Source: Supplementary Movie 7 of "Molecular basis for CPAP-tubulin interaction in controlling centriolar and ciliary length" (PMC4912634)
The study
CPAP binds tubulin, the building block of microtubules, through a domain called PN2-3. The authors study this binding by structural and biochemical methods, and test CPAP variants in cultured human cells and in flies, looking at centrioles and cilia.

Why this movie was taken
It is the second live example of human RPE1 cells expressing CPAP EE343RR-GFP, in which two neighbouring glutamates of PN2-3 (E343 and E344) are replaced by arginines. Other movies show cells expressing wild-type CPAP-GFP for comparison. The single greyscale panel shows GFP fluorescence, that is, where the tagged CPAP is. White squares mark the centrioles being followed. The movie starts with a mitotic cell, and the centrioles of both of its daughter cells are followed. Time-lapse fluorescence microscopy, 40x water objective, one frame every 5 min; the clock (hr:min) runs from 00:00 to 05:25. Scale bar 5 µm.

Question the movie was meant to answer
What do the CPAP EE343RR-GFP-labelled centrioles look like over time in living cells, and does their size, shape or arrangement change?

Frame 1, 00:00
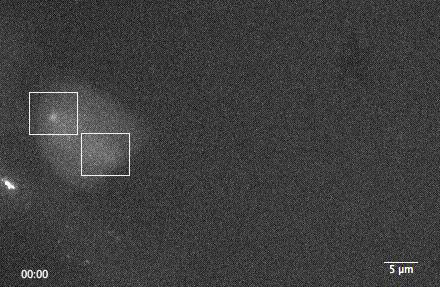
The cell is in mitosis, rounded up, with CPAP EE343RR-GFP spread through its cytoplasm as a diffuse haze and concentrated at one faint spot, probably the centrioles at one spindle pole. The second followed site, about 10 µm away, shows only a vague brightening, so its centrioles are either weakly labelled or out of focus. That spacing would suit two spindle poles, though neither the spindle nor the chromosomes are labelled.

Centrioles are short barrels of nine microtubule triplets, normally about 0.5 µm long in human cells. They organise the centrosome and template cilia. Each pole normally carries a mother-daughter pair, so each daughter cell inherits two centrioles, which disengage and each build one new procentriole in the next S phase. CPAP helps build the centriole wall, and in other work excess CPAP makes centrioles overlong, so its activity must be restrained. Swapping two acidic residues of PN2-3 for basic ones should weaken tubulin binding. The experiment asks whether centrioles carrying this variant keep their size, shape and number.

A neighbouring cell at the edge holds a far brighter, rod-like CPAP structure roughly 2 µm long. It may be overgrown or clustered centrioles, or an aggregate; the followed cell shows nothing comparable yet.

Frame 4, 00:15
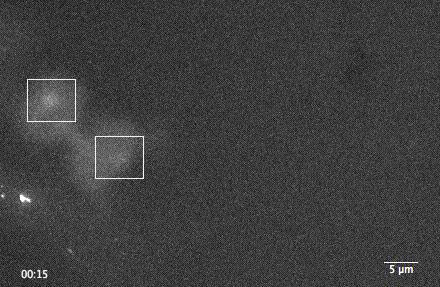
The cell passes from mitosis into cytokinesis, and each forming daughter takes one pole's centrioles with it. The two followed sites stay about 10 µm apart for the first 5 min, reach roughly 12 µm by 00:10 and 13-14 µm by 00:15. This fits anaphase B, in which sliding midzone microtubules and cortical pulling drive the poles apart, although the chromosomes and spindle are unlabelled. A focus of CPAP EE343RR-GFP becomes discernible at the second site at 00:10, which strengthens the reading of two spindle poles. Between 00:10 and 00:15 the cytoplasmic haze pinches into two lobes joined by a narrower bridge, so the cleavage furrow, presumably closed by an actomyosin ring, is well advanced.

Expression of the variant therefore does not prevent pole separation or furrowing in this cell. Both foci stay faint and compact, then look blurrier at 00:15, probably from defocus as the cell changes shape. Neither shows elongation, and single centrioles cannot be resolved. The neighbour's CPAP structure drifts but remains bright and elongated.

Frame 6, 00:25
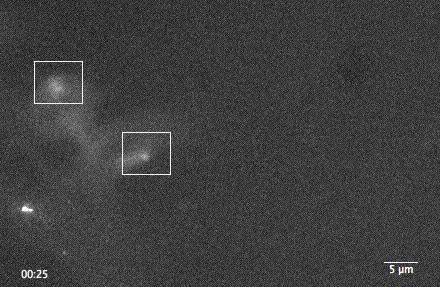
The daughters move apart and probably begin to flatten and re-adhere, each carrying its own CPAP EE343RR-GFP focus. The foci go from about 13-14 µm apart to 15 µm at 00:20 and 17 µm at 00:25. With the furrow already well advanced, this later separation probably owes more to daughters crawling apart and centrosomes moving within them than to anaphase B. The cytoplasmic haze thins and spreads, as expected when rounded cells flatten, but faint signal still lies between the daughters, so abscission cannot be judged.

At 00:25 the second daughter's centrioles sharpen into a compact spot, probably by coming into focus rather than by rapid CPAP recruitment. A faint, broad streak of 3-4 µm trails from this spot toward the sister. It could be a thicker strip of cytoplasm, CPAP along microtubules, or a defocused centriolar extension; one frame cannot decide. The first daughter's focus remains blurred, so neither centriole length nor number can be read yet.

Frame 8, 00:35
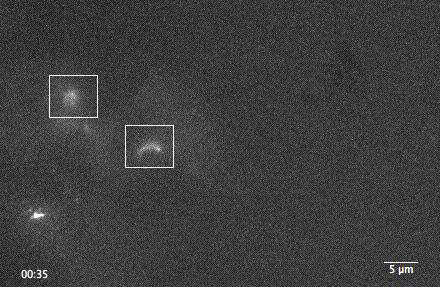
The second daughter's centrosome carries a long, curved CPAP EE343RR-GFP structure. The blurred streak of 00:25 persists at 00:30, then sharpens at 00:35 into a thin arc about 4 µm long, brightest at the end away from the sister. This largely rules out the earlier suggestion of a strip of cytoplasm. Centrioles normally elongate over hours, so the arc was probably inherited from the mother cell and has now come into focus, making the earlier compact appearance unreliable.

The arc is roughly eight times normal centriole length. Since a daughter normally inherits two centrioles, it could be one very overlong centriole, a microtubule extension coated with the variant, or two elongated centrioles lying end to end; any of these would fit loss of a restraint on elongation. Its bend suggests a slender microtubule bundle or a join rather than a stiff, full-width barrel, but without a microtubule label this remains a guess.

The first daughter's focus is briefly sharper at 00:30, then blurs again, so its length remains unknown. The two sites stop separating and come back to about 14-15 µm apart, probably as the daughters spread and their centrosomes reposition.

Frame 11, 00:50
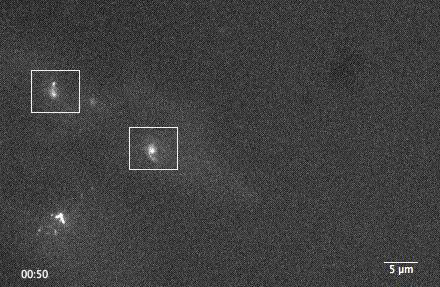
The second daughter's CPAP EE343RR-GFP structure is flexible or free to turn: its 4 µm arc tightens into a hook at 00:40, and by 00:50 it is a bright focus with a curved tail of about 2 µm. Because the focus brightens as the arc shortens, the structure has probably bent or tilted toward the optical axis, stacking its signal, rather than disassembled. Breakage or microtubule shrinkage cannot be excluded. This bending favours a slender extension over a rigid, full-length centriole barrel.

The first daughter's centrosome finally resolves, from one point within haze into two foci 1.5-2 µm apart, joined at 00:50 by fainter signal. These could be its inherited centriole pair or the ends of one elongated structure; improved focus probably explains their appearance.

The two centrosomes separate again, to about 17 µm. A faint spot between the daughters may be the midbody or a stray CPAP particle. The neighbour's structure now looks forked, favouring several clustered rods over one.

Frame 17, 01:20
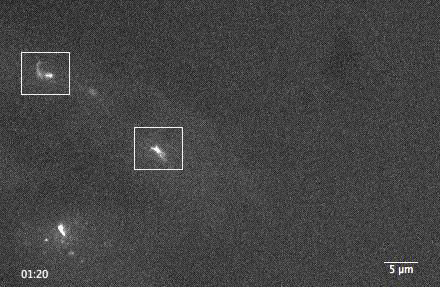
Both daughters, now in early G1, carry overlong CPAP EE343RR-GFP structures. The first daughter's two foci become a continuous arc of about 2.5 µm at 00:55, then a bright rod of 1-1.5 µm with a dimmer curved filament at an angle. By 01:20 the rod and filament look almost separated, so they may be two centrioles or one kinked structure.

The second daughter's centrosome has a similar layout: a short bright bar with one or two faint tails from 01:00, lining up into a structure of about 3 µm by 01:15. This regained length supports bending or tilting over disassembly at 00:50. The bright parts are probably centriole walls rich in the variant, and the dim parts slender microtubule extensions. Finding this in both sisters so soon after division favours inheritance from the mother cell.

The centrosomes move to about 20 µm apart. The faint spot persists between the daughters on a weak strand, which favours a midbody and probably incomplete abscission.

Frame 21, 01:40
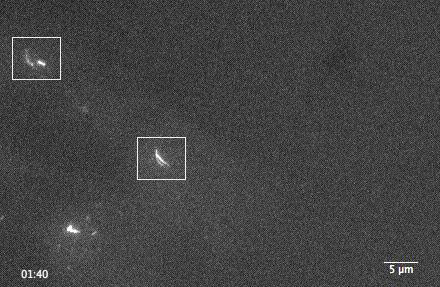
The first daughter's overlong structure now resolves into two separate bodies, most simply its two inherited centrioles moving apart. The bright rod of about 1.2 µm almost touches the base of the dim, curved 2.5 µm filament at 01:25, then swings round, and a clear gap of well under 1 µm lies between them by 01:40. This favours two centrioles over the kinked structure considered earlier, though a broken-off extension remains possible. Their unequal brightness suggests different loads of CPAP EE343RR-GFP, perhaps reflecting centriole age.

The second daughter's centrosome opens at 01:25-01:35 into two thin strands that spread from a bright junction, with a short arm of under 1 µm projecting on the other side. By 01:40 the strands fold nearly parallel and the arm falls into line, giving a 3 µm arc. Three ends could come from two elongated centrioles crossing or held together near one end, or from one centriole whose microtubules have splayed apart.

Neither cell shows clear lengthening, so these 20 minutes bring rearrangement rather than growth. The centrosomes separate to about 24 µm, while the presumed midbody dims, through defocus or progressing abscission.

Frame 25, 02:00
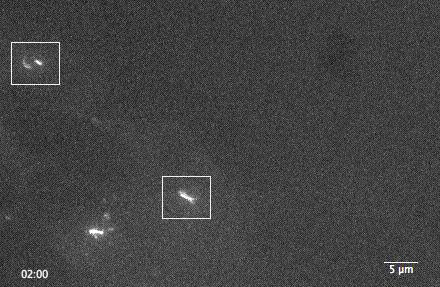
The first daughter's two CPAP EE343RR-GFP bodies move independently but stay close, as expected of two disengaged centrioles on a loose tether. Their centres drift from about 2 to 2.5 µm apart by 01:50, then return to roughly 2 µm, while the rod turns and the filament straightens, then curls into a hook. Separate motion weakens the kinked-structure reading further, though a detached extension remains possible. The filament's flexing again suits a thin microtubule bundle.

In the second daughter, the short arm swings out of line with the paired strands again from 01:45, restoring a branched figure at 01:50, before everything packs into a thicker, brighter bar of about 2.5 µm by 02:00. Side-by-side alignment, possibly with tilt, explains this better than loss of material, since the structure's total CPAP signal does not fall. The return of the same three arms fits two elongated centrioles or one splayed, branched one.

The centrosomes reach about 30 µm apart, mainly through the second daughter's movement, probably cell migration. A faint strand persists between the sisters, so abscission remains unproven.

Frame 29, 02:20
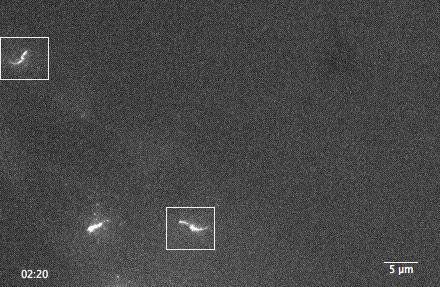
Both daughters' overlong structures unfold without clear growth. In the second daughter, the packed bar of about 3 µm separates into two offset strands at 02:05. By 02:15 these are drawn out nearly end to end into a curve of about 4.4 µm, brightest in the middle with a dimmer tail at each end. The bright middle is probably where strands overlap, so strands shifting or swinging apart explains the extra length better than 1.5 µm of new microtubule in 15 minutes. Two elongated centrioles joined near one end would fit, as would one splayed centriole.

In the first daughter, the rod swings upright, then meets the curved filament end to end at 02:10-02:15, forming a nearly continuous S by 02:20. The two bodies had lain apart across a clear gap for about half an hour, so renewed contact or overlap of two centrioles explains the S better than one kinked structure. Their return to each other suggests a loose tether, although a chance meeting in this crowded spot would look the same.

The centrosomes reach about 36 µm apart, probably by continued migration, while the presumed midbody is barely visible.

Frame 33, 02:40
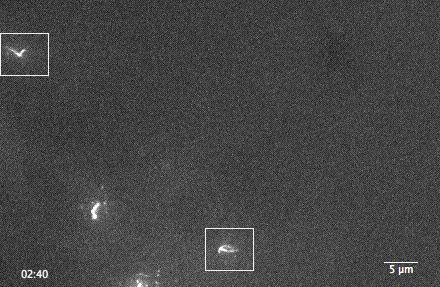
The overlong centriolar structures fold at persistent contacts, again without clear growth. In the first daughter, the S opens into a V by 02:30. Its bright arm of about 1.3 µm and dimmer arm of about 2 µm stay joined at the vertex while the dimmer arm swings and straightens. After their earlier separation, this looks most like two centrioles held or resting tip to tip, although overlap could hide where each one ends.

In the second daughter, the end nearer the sister curls into a hook at 02:30. The extended curve then folds into a roughly 3 µm figure, with two strands separated by a narrow gap and meeting at the hooked end by 02:40. Strands swinging back alongside each other explain the shortening better than disassembly.

That centrosome accelerates, from about 0.5 µm to over 3 µm per 5 min, leaving the sisters' centrosomes about 43 µm apart. Migration or forces on its microtubules could be bending the strands. The neighbour's bright CPAP mass stretches to about 5 µm at 02:35, with one piece almost detached, then compacts again by 02:40, which favours several loosely held pieces over one rod. The presumed midbody is no longer discernible, which fits abscission but also defocus.

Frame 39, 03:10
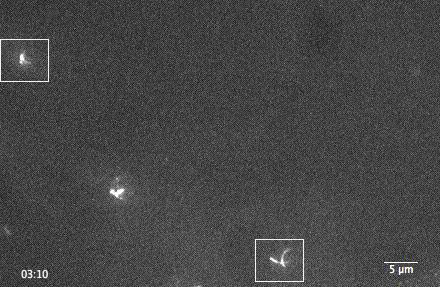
The second daughter's overlong structure now reads best as two elongated centrioles joined or crossing near one end. Its two strands bow apart from their narrow loop, and by 02:50-03:00 short stubs project beyond the junction, giving an X-like figure. By 03:10 the strands form a wide V, with a straight arm of about 2.3 µm, a curved arm of nearly 3 µm and a small stub past the vertex. Crossing filaments explain four ends more simply than one splayed centriole, although branching isn't excluded. The bend in only one arm suggests that their stiffness or load differs.

The first daughter's V becomes a K. From 02:55 a dim arm projects on each side of the bright rod of about 1.4 µm, and both arms are still there at 03:10. The rod has probably come to lie against the middle of the dimmer, bent filament, whose two ends stick out; this again fits two bodies rather than one kinked centriole. Neither structure clearly grows. The neighbour's rod also opens into a V, supporting a cluster.

The second centrosome keeps moving at about 1-2 µm per 5 min, leaving the sisters' centrosomes about 49 µm apart, consistent with continued migration.

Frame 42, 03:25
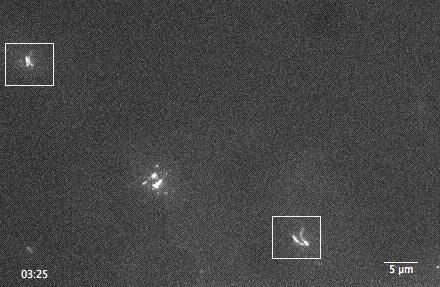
The overlong centriolar structures keep hinging without clear growth. In the second daughter, the V closes progressively. The curved arm swings toward the straight one, the small stub past their junction is still present at 03:20, and by 03:25 two arms of roughly 2.3 µm meet at one bright end. The lost stub probably means the crossing strands turned or slid into line at the junction, though tilt could also hide it.

In the first daughter, the bright bar briefly opens into two short strands side by side at 03:15, while the two dim arms keep projecting from it in different directions through 03:25. These persistent extra ends favour two crossing or overlapping centrioles over one kinked one.

The neighbour's bright CPAP cluster comes apart into a bar, a round body and several small pieces while travelling about 6 µm. This fits many loosely held rods or fragments, or aggregates.

The second centrosome still moves 1-2 µm per 5 min, but sideways relative to its sister, so the separation holds near 50 µm.

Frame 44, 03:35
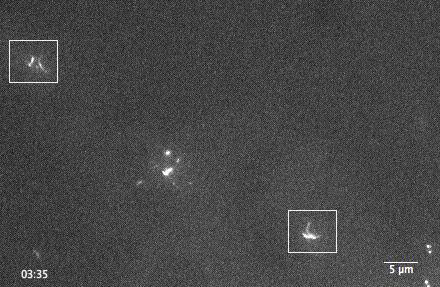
The first daughter's two elongated bodies separate again. The crowded arms of 03:25 resolve by 03:30 into a straight, bright rod of about 1.5 µm and a dimmer, bowed filament of about 2 µm lying side by side, and by 03:35 they tilt apart with a gap of under 1 µm. Returning to this rod-plus-filament pair favours two loosely tethered centrioles over one kinked one, and the extra arms were probably the filament's two ends behind the rod. The rod now has two lobes about 0.9 µm apart and is some 0.3 µm longer than its 1.2 µm before 02:10. Slow elongation, a fragment added at one end or a flatter tilt could each explain this; the filament has not clearly lengthened.

In the second daughter, the V turns into an inverted T: a bright bar of about 2.5 µm with a dimmer upright arm. A stub again projects past the junction, so it was hidden by alignment or tilt, and crossing filaments remain the best reading.

The neighbour's CPAP pieces scatter further, the round body moving from about 1.5 to 2.8 µm from the bar, which suggests detached fragments or aggregates. Compact CPAP spots also enter at the field's edge, presumably in another cell. The sisters' centrosomes drift in similar directions, keeping their separation roughly constant.

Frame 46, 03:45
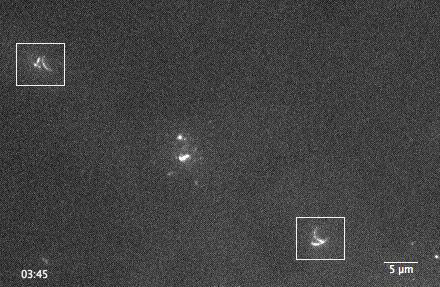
The second daughter's longer strand swings clear of its partner and shows the inverted T to be partly a product of overlap. At 03:40 the dim upright arm curves into the bar, and by 03:45 it continues as a bent strand that meets the separate bright bar toward its far end, with a short stub still projecting beyond the meeting point. The bent path is about 3 µm and the bar about 2 µm, close to the two arms at 03:10. This fits two overlong centrioles touching or crossing a little short of one end, and again indicates bending without growth.

In the first daughter, the rod's two lobes part more clearly at 03:40, into a short bright bar and a round spot at its end, while a fainter spot lies between rod and filament and looks like a short side arm by 03:45. A constriction or break in the rod, or uneven CPAP along it, would explain the lobes. The fainter spot may be a fragment or unresolved strand; procentriole assembly would be early, with the cell probably still in G1.

Sparse CPAP signals far apart shift together by about 1-1.5 µm, so stage drift probably explains the sisters' shared movement noted before. The neighbour's bar and round body travel about 3 µm together, arguing against continued scattering.

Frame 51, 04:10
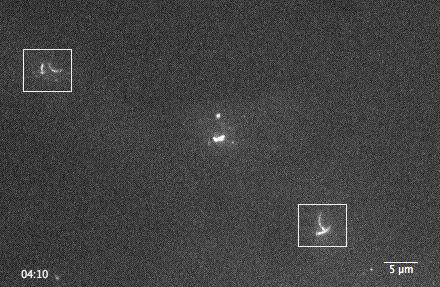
The second daughter's two overlong strands keep a stable contact. From 03:50 to 04:10 the curved arm of about 2.5 µm meets the bright bar partway along, leaving a stub of just under 1 µm beyond, and this Y-shape barely changes over five frames. A side attachment could be a daughter centriole still held near its mother's end, two filaments in contact, or a branched centriole. In other work, overlong centrioles in cancer cells can branch at their tips or form extra procentrioles along their length (PMC5871873).

In the first daughter, the faint side arm beside the rod folds in or disappears by 03:55, so it was no stable new procentriole. The second lobe at the rod's end does persist, keeping the rod about 1.5 µm long. The rod stays separate from the filament of 2-2.5 µm, which swings outward and curls, supporting two unattached or loosely tethered centrioles. Nothing clearly lengthens over these 25 minutes.

The sisters' centrosomes move in different directions, ending about 2 µm closer together, so stage drift alone does not explain it. The neighbour's bar and round body travel about 6 µm together, staying roughly 3 µm apart, as if carried by one moving cell.

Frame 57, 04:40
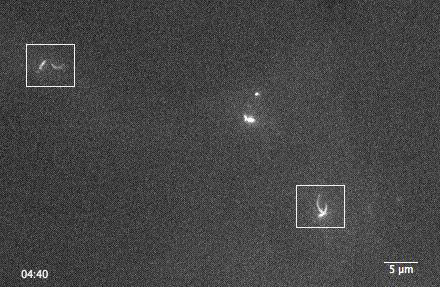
The second daughter's two overlong strands pivot about a lasting contact rather than grow. The bright bar, about 2 µm long, swings step by step from lying across the base of the curved arm to standing nearly alongside it, so the Y of 04:10 closes into a narrow U by 04:30. A short stub lies beyond the contact at 04:20, merges into the bright base at 04:30 and shows again by 04:40. Alignment therefore probably hides the stub, which favours two touching or crossing filaments over a rigid branch.

In the first daughter, the rod of 1.5-1.6 µm tilts about 40° while the dimmer filament straightens, then curls again. A gap of roughly 1 µm or less remains between them, fitting disengaged centrioles on a loose tether, with the filament the more flexible. The rod keeps its two-lobed form in most frames, and no further CPAP focus persists beside either body. The pair's CPAP signal is about a quarter weaker than before 04:15, against about a seventh in the sister, through defocus, bleaching or some loss of CPAP.

The sisters' centrosomes come slightly closer, to about 45 µm. The neighbour's bar and round body advance another 5-6 µm together, again as if carried by one migrating cell.

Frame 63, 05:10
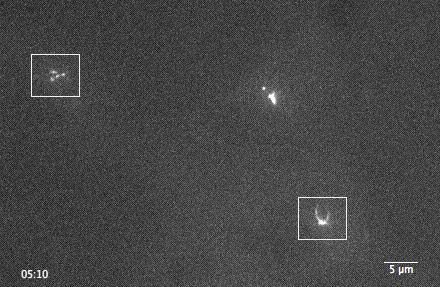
The first daughter's two elongated bodies swing back almost into contact, then each resolves into two spots. The rod and filament nearly meet by 04:50. From 05:00 each looks like a pair of spots, and by 05:10 four CPAP EE343RR-GFP spots span about 2 µm, where the pair had covered about 3.5 µm. The rod's two lobes, visible since 03:30, move to about 1.1 µm apart with a dark gap between them, while the filament's two bright ends stay about 0.9 µm apart and linked. The total CPAP signal does not fall, so CPAP is redistributed rather than lost. Breakage of the rod and folding or tilting of the filament would fit, but overlap and patchy CPAP remain possible, and the spots cannot be counted as new centrioles.

In the second daughter, a narrow notch separates the curved arm from the bright bar at 04:45-04:50, so their contact may be only close apposition or a loose tether rather than a branch. The arms then bow apart, and by 05:10 a wide U rises from a bright base of about 1 µm, with no clear lengthening.

The neighbour's round body closes from about 4 to 2 µm from its bar, so the two are not rigidly linked.

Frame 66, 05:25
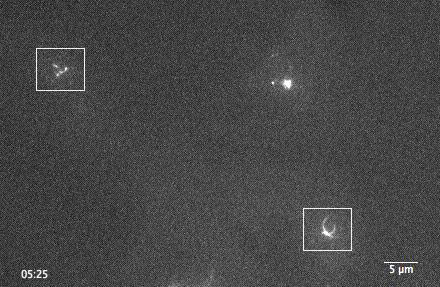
The overlong centriolar structures end the movie still bending and regrouping, without clear lengthening. In the second daughter, the bright base of 1-1.5 µm tilts and a short stub shows at one side. The longer, dimmer arm curls inward at its tip, turning the wide U into a nearly closed C about 2.5 µm tall. Such tight curvature favours a slender microtubule bundle over a full-width barrel.

In the first daughter, the four spots keep their arrangement until 05:20, then one moves, leaving a line about 1.5 µm long with a separate short piece beside it. Followed frame by frame, the separate piece is probably the main part of the former rod. The line is probably the filament with the rod's other lobe now at its end, about 1.3 µm from its old partner. This widening gap makes breakage of the rod more plausible than overlap alone, although five-minute sampling leaves each spot's identity uncertain. In other work, centrioles overgrown by excess CPAP become shorter and more numerous, which suggests fragmentation (PMC5871873).

Over five hours, both sisters kept micrometre-long, flexible structures, probably inherited from the mother cell. The movie therefore shows abnormal size and shape persisting, rather than the main overgrowth itself; attributing it to the variant requires the wild-type comparison.

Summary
Centrioles are normally microtubule barrels about 0.5 µm long, and each daughter cell inherits a pair. CPAP helps build the barrel wall, and the EE343RR change, in its tubulin-binding domain, should weaken tubulin binding. At 00:00 a mitotic cell showed diffuse CPAP EE343RR-GFP and one faint focus. By 00:15 two foci, probably spindle poles, had separated to 13-14 µm and the cytoplasm had furrowed. As the daughters flattened, a curved structure of about 4 µm became clear in one (00:35), and an elongated or double one in the other (00:50-00:55). Their presence in both sisters so early suggests inheritance from the mother cell. The first daughter later held a bright rod and a dimmer filament of 2-2.5 µm that touched, crossed and parted repeatedly. The rod measured about 1.2 µm before 02:10 and 1.5 µm, with two lobes, from 03:30. The second daughter held two strands of 2-3 µm that pivoted about a shared contact. The sisters' centrosomes moved up to about 50 µm apart, probably through migration. The structures bent, folded and regrouped to the end, and the first daughter's pair resolved into four spots from 05:05.

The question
The movie answers this partly. Centrioles labelled by CPAP EE343RR-GFP look abnormally long, thin and often bent, several times normal length in both daughters (00:35, 02:40, 03:45, 05:25). Their apparent shape and arrangement change continually: in the second daughter from arc to hook (00:35-00:50), extended curve (02:15), V (03:10), Y (04:10) and nearly closed C (05:25); in the first from separated rod and filament (01:40) to V (02:40), K (02:55-03:10), rod and filament again (03:30) and separate spots (05:05-05:25). Sustained growth is not seen. The rod's gain of about 0.3 µm is the only candidate for lengthening, and a flatter tilt or an added fragment could explain it.

In the study's wild-type movies, both labelled centrioles together span only about 1.2-1.6 µm and stay compact for over seven hours. The other EE343RR movie shows long filaments emerging from a compact focus over hours. This supports an effect of the variant, but the movies do not report expression levels. Modest excess of wild-type CPAP alone gave centrioles over 1 µm in about 10% of U2OS cells (PMC11756378). The onset of overgrowth here, the exact centriole number and whether every filament is a true centriole remain unresolved.

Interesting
1. The dim filaments curl tightly (05:25), whereas bright parts mostly stay straight. The filaments may be incomplete microtubule bundles extending from a fuller centriole wall. I am confident they bend, but only moderately confident of the cause. Correlative electron tomography, or expansion microscopy for acetylated tubulin, centrin and distal-end proteins, would test this.

2. The second daughter's strands keep returning to a shared contact, opened only by a narrow notch (04:45-04:50), while the first daughter's pair shows clear gaps. The sisters may differ in centriole linkage or disengagement, or one strand may be branched. Confidence is low, because overlap mimics junctions. Fast three-dimensional imaging with centrin and C-Nap1 or rootletin markers, followed through S phase with a cell-cycle reporter, would help.

3. The first daughter's rod becomes two-lobed (03:30) and its lobes later move apart (05:10-05:25) without loss of total CPAP signal. A neighbour's far brighter CPAP mass also separates into a bar, a round body and small spots (03:15-03:45). Long structures may break, as suggested for centrioles overgrown by excess CPAP (PMC5871873), or CPAP may become patchy or aggregate. Confidence is low to moderate. Imaging CPAP with tubulin and centrin, then testing whether pieces nucleate microtubules or recruit γ-tubulin, would distinguish these.

